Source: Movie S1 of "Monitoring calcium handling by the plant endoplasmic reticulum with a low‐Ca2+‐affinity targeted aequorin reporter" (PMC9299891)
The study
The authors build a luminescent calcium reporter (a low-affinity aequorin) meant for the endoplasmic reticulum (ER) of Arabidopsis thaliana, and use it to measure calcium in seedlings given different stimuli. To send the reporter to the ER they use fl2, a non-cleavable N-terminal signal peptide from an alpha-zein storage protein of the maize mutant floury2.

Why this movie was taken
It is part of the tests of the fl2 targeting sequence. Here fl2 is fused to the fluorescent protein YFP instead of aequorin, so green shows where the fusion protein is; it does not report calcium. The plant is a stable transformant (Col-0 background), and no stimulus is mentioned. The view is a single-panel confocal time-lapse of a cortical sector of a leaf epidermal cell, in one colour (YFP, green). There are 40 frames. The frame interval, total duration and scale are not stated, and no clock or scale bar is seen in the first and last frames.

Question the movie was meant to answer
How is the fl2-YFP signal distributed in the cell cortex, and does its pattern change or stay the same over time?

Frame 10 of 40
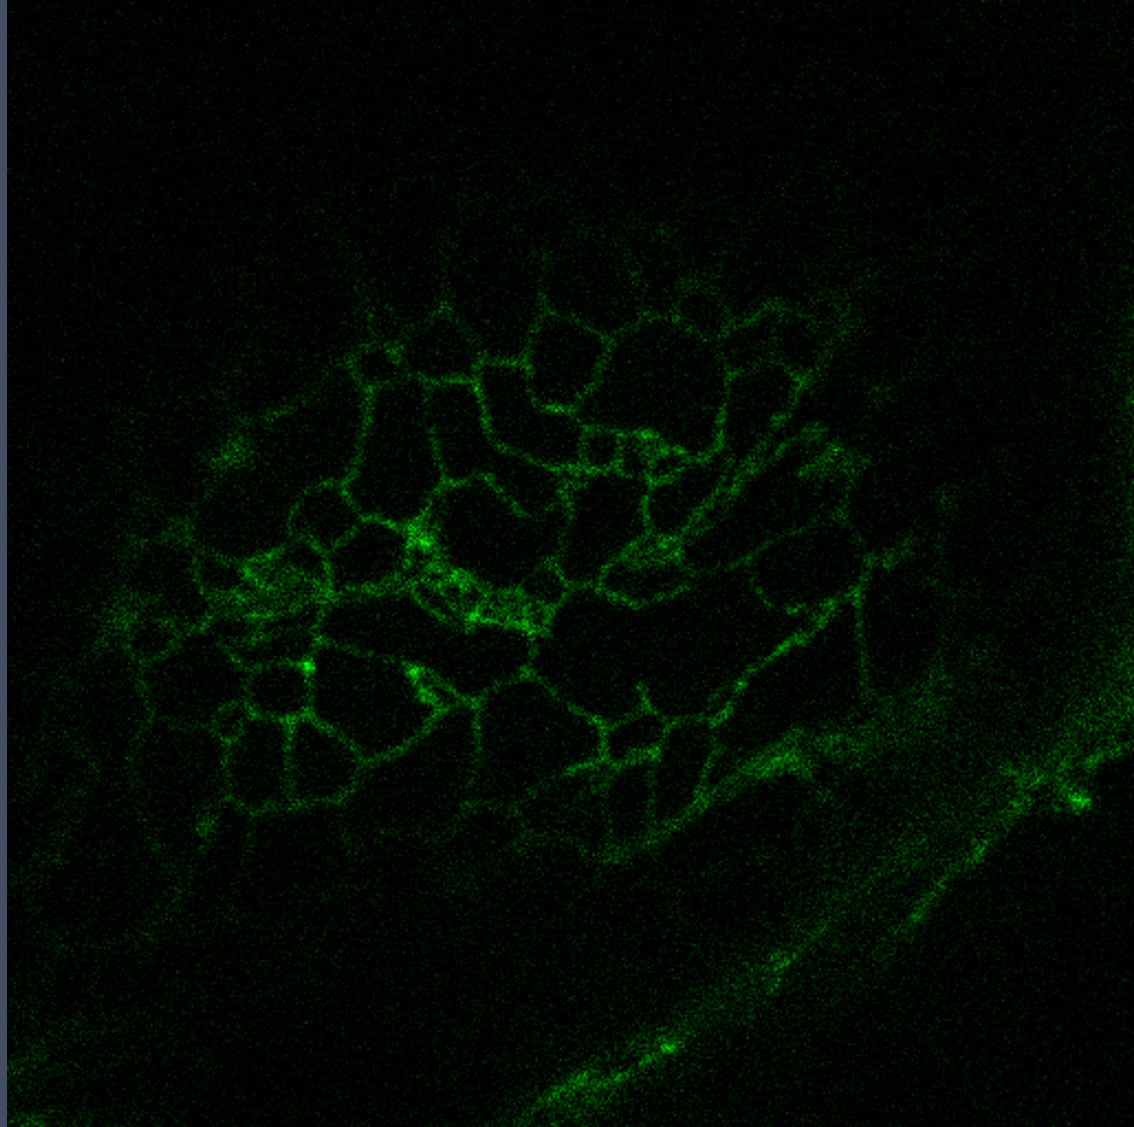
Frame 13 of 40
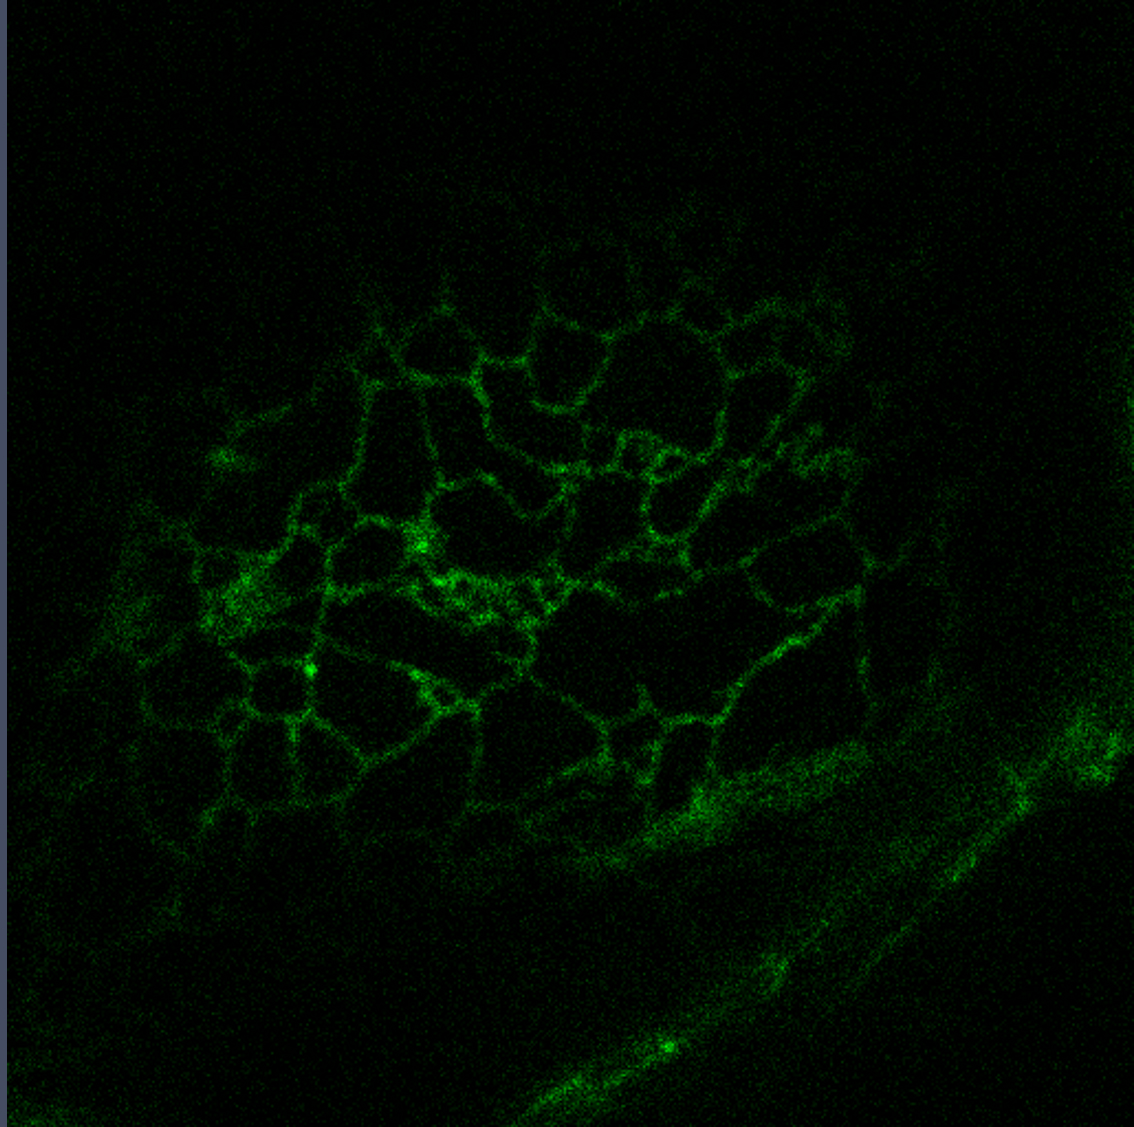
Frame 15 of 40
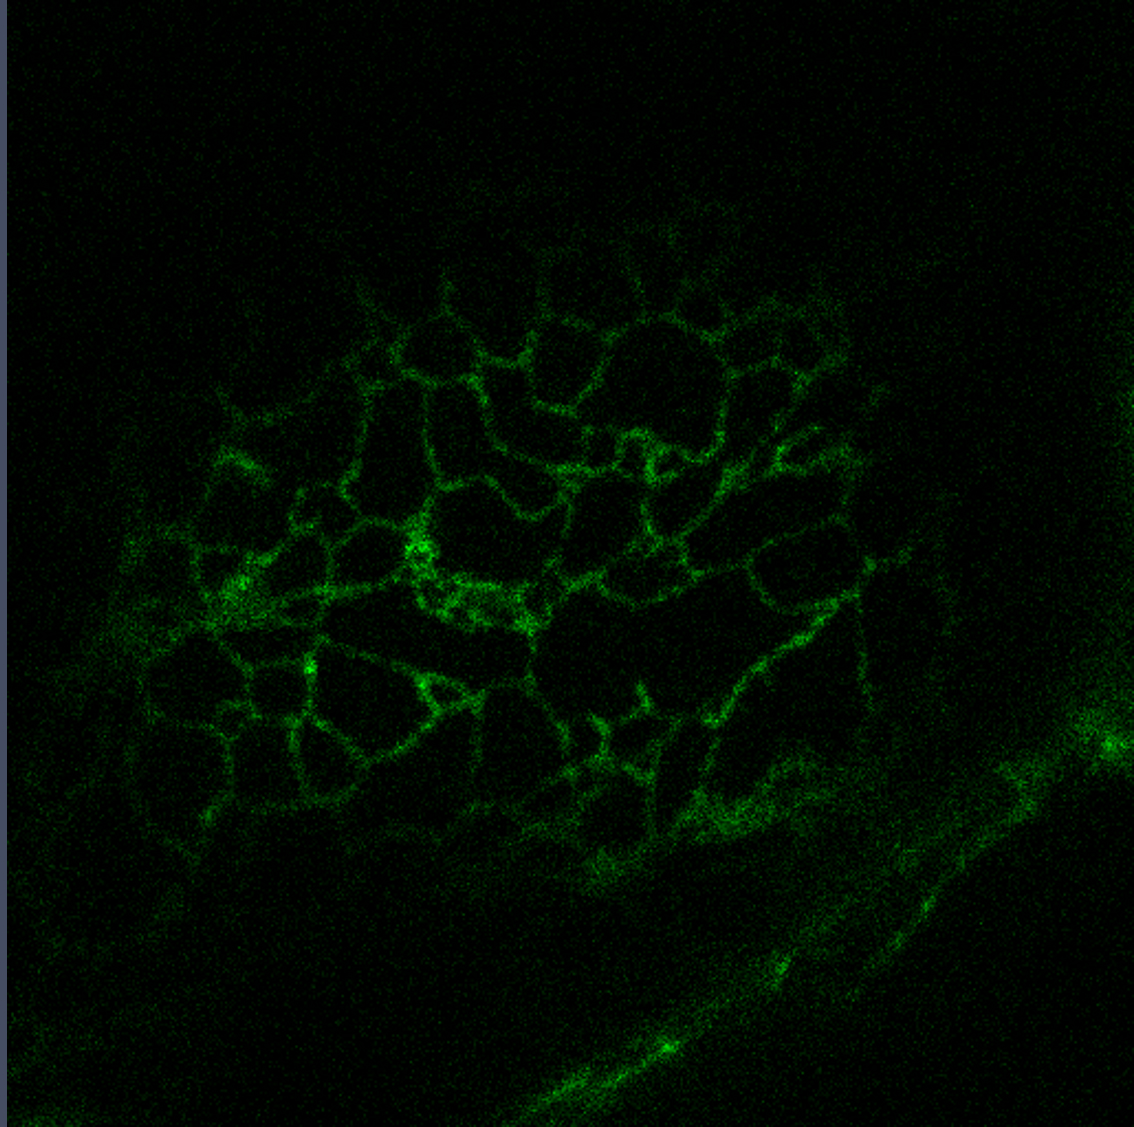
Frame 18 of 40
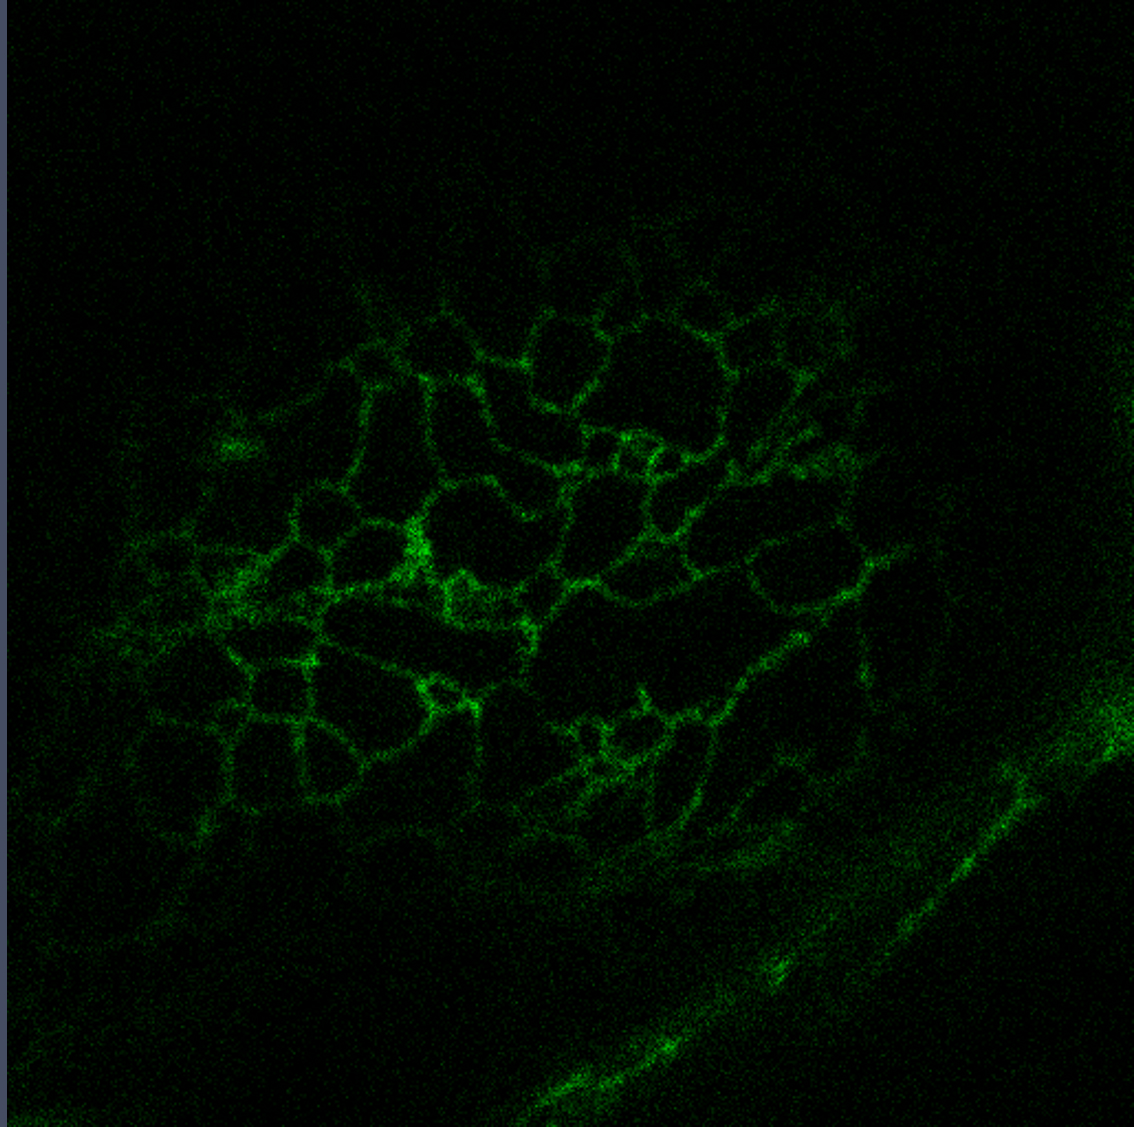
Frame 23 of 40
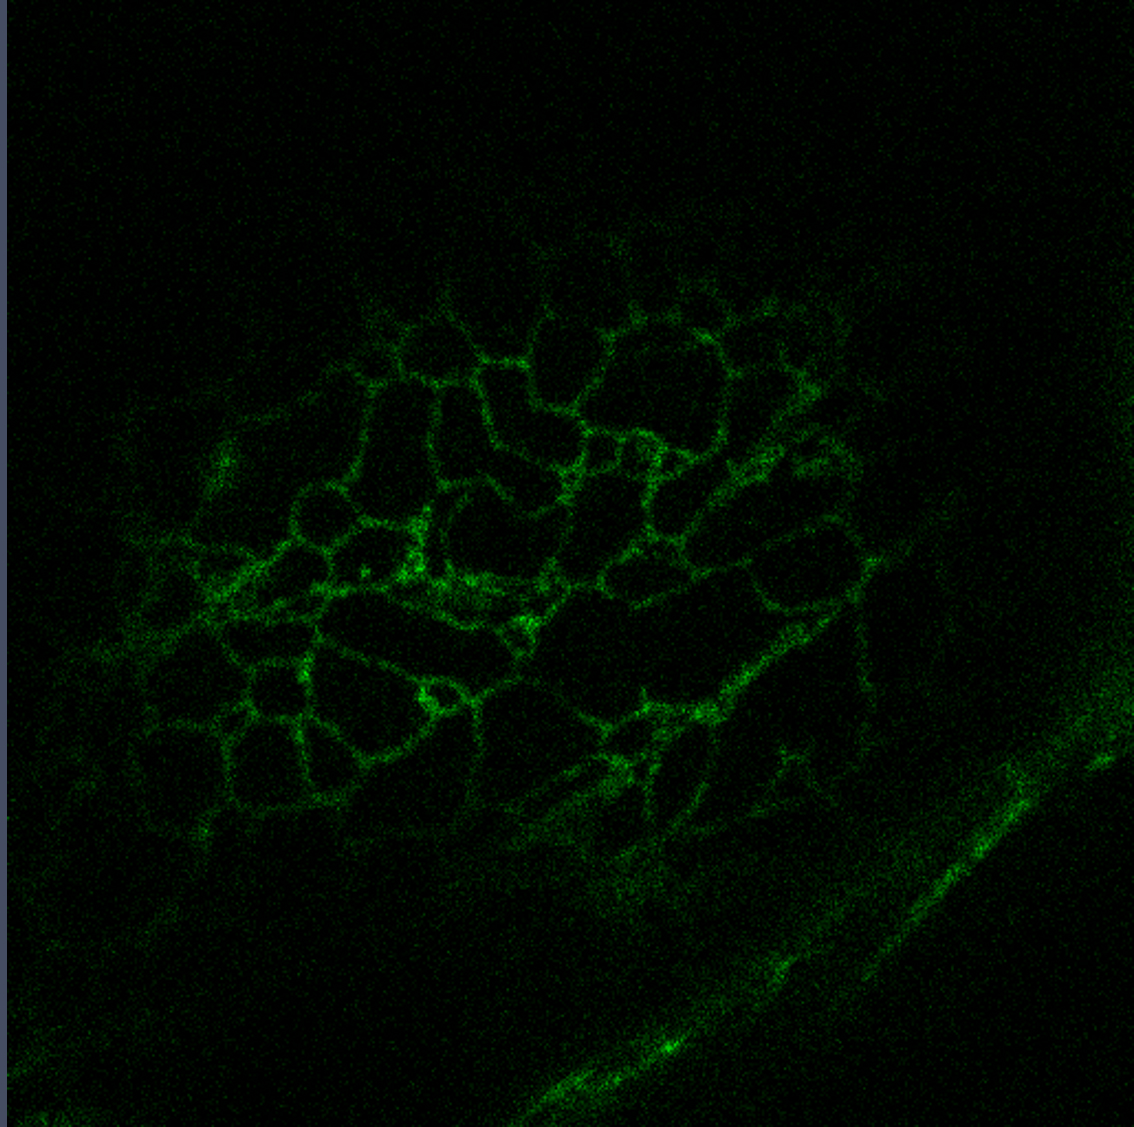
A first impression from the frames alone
Passage of a streaming ER mass coincides with a burst of local rewiring beside it. Seen: a broad, diffuse mass arrives about frame 9, is densest at 11-14 and breaks up by 16-18. In the adjacent cluster the junction slides at 13-15, a strand parts at 18-19, and a sheet-like patch forms at about 21-23 and moves off. Many polygons farther from the stream keep their shape. The notes treat these as separate events. Inference: streaming ER or its actin bundle may tug on nearby cortical tubules, shedding membrane into them and breaking or relocating weak junctions. A shared actin change, or a focal shift in that region, are alternatives.

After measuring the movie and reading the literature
Membrane clump passes, neighbours rewire later, link unproven
In one leaf cell a dense clump of labelled endoplasmic reticulum slides along the edge of the fine membrane network and the junctions beside it rearrange shortly afterwards, but equally large rearrangements happen far away at other times, so this single event cannot show that the clump caused them.

This is one passage beside one cluster in one cell, and the paper has no other movie. The tests that cause would need (many passages, actin, photoactivated ER) cannot be run here.

The two ingredients are real. A dense mass of labelled endoplasmic reticulum enters from the right, follows an existing tubule and breaks up; brightness on its track doubles by frames 13-14 and is at baseline by 25. Beside it a junction slides, a strand is lost and a sheet-like patch forms and moves on. Drift, focus and repeated frames do not explain this.

The link is weaker than the first reader proposed, but not absent. While the mass is present the cluster is average: 57 of 118 boxes change as much or more, with no distance effect. In frames 17-21, as the mass disperses, the cluster has the largest excess over baseline of all 118 boxes, and boxes within 150 px exceed far ones (rho -0.25, nominal p 0.007; p 0.11 in 31 non-overlapping boxes). I first reported no local effect; that was too strong, since my distance test misses a 3-px jiggle applied along the path.

Three results stop this from being evidence of cause. The window was chosen after seeing the burst: with free choice of window, 24 of 118 boxes, 15 of them far away, match the cluster. Eight of 78 far groups of the same size show as large a rise. And near activity stays raised until about frame 31, so it is a step, not a burst tied to the passage. The lagged correlation with the mass (0.64) has a circular-shift p of 0.18. Distant polygons are not quieter overall: the cluster's before-after change is 0.25, the median box 0.30.

The strand on the mass's own track ends up differently arranged: noise-corrected change 0.61 against 0.26 in an equal later gap, and the largest difference of 20 non-overlapping boxes lies there. There is no equal gap before the passage, signal is low and the site was already changing, so this is tentative.

Most likely this is ordinary bulk flow, presumably actin-myosin driven, beside independent remodelling (about 60%). A delayed pull or membrane transfer (22%) and a shared actin change (16%) remain open. The paper says only that the movie shows typical rapid remodelling. PMC7094074 describes both movements as interlinked; my searches found no test of rewiring against distance from a passing stream, and this movie does not supply one.

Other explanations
1. The stream tugs on, or sheds membrane into, nearby tubules, with a delay (the reader's reading), about 22%. For: delayed rise strongest in the cluster and within 150 px; cluster brightness rises from about 18 to 23-24 at f13-18; mass touches the lower cluster by f12-15. Against: not raised while the mass is densest; near activity stays raised until about f31, long after it left; 8 of 78 far groups match it; circular-shift p 0.18; the cluster strand already thickens at f8-10, before contact; the touching polygon stays recognisable (0.25 across). Brightness may be out-of-focus overlap.
2. A shared actin rearrangement moves the mass and the cluster, about 16%. For: joint, lasting rise in that sector, and the patch moves on towards the upper-right strand. Against: nothing direct; actin was not imaged.
3. Focus shift or drift, about 2%. Against: sharpness flat, drift about 3 px.
4. Identity, compatible with all above: the mass may be ER caged round a plastid; Figure S3a shows fl2-YFP caging chloroplasts. No dark round core is seen, but the movie has no chlorophyll channel.

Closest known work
Nearest: PMC7094074 (opened in passages) separates plant ER remodelling from bulk flow, calls them strongly interlinked, and describes streaming ER as dense reticulate strands. Same: both movements; differs: no test of remodelling against distance or time from a passing stream. That test is what is left as new, and one event does not settle it.
PMC4033215 (opened in passages): tubule growth, lateral sliding and cisternal expansion, controlled mainly by actin and myosin. Same: the classes of cluster event; differs: no stream-neighbour link.
PMC5216105 (opened in passages): review; pulling a Golgi stack by optical trap remodels attached ER. Same: local pulling can rewire ER; differs: imposed force.
PMC13680970 (opened in passages): boosting ER movement sped up only Golgi and peroxisomes, taken as evidence against general drag. Differs: between organelles, not within ER.
PMC10726010 (opened in passages): ER tubules rearrange around plastids; differs: plastid contact sites.
PMC5853952 (opened in passages): ER movement and streaming both slow in plasmolysis; differs: whole cell.

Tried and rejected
Rejected after the check: my first conclusion that there is no local effect at all. It rested on start frames 9-17 and a rank test that misses a 3-px jiggle along the path; the later window shows a near-far difference. Also tried: simple before/after gradient (none); generalised brightness-change link over 47 boxes (weak, flat in lag); lagged correlation (r 0.64, circular-shift p 0.18); free-window and random-site nulls; focus, drift, saturation and duplicate frames (rejected). Onward membrane transfer along the upper-right strand: bright spots there recur at f27-32, so not attributable to the stream. Reading the cluster as the most altered site: rejected, 62% of boxes change more from f5-8 to f28-31.

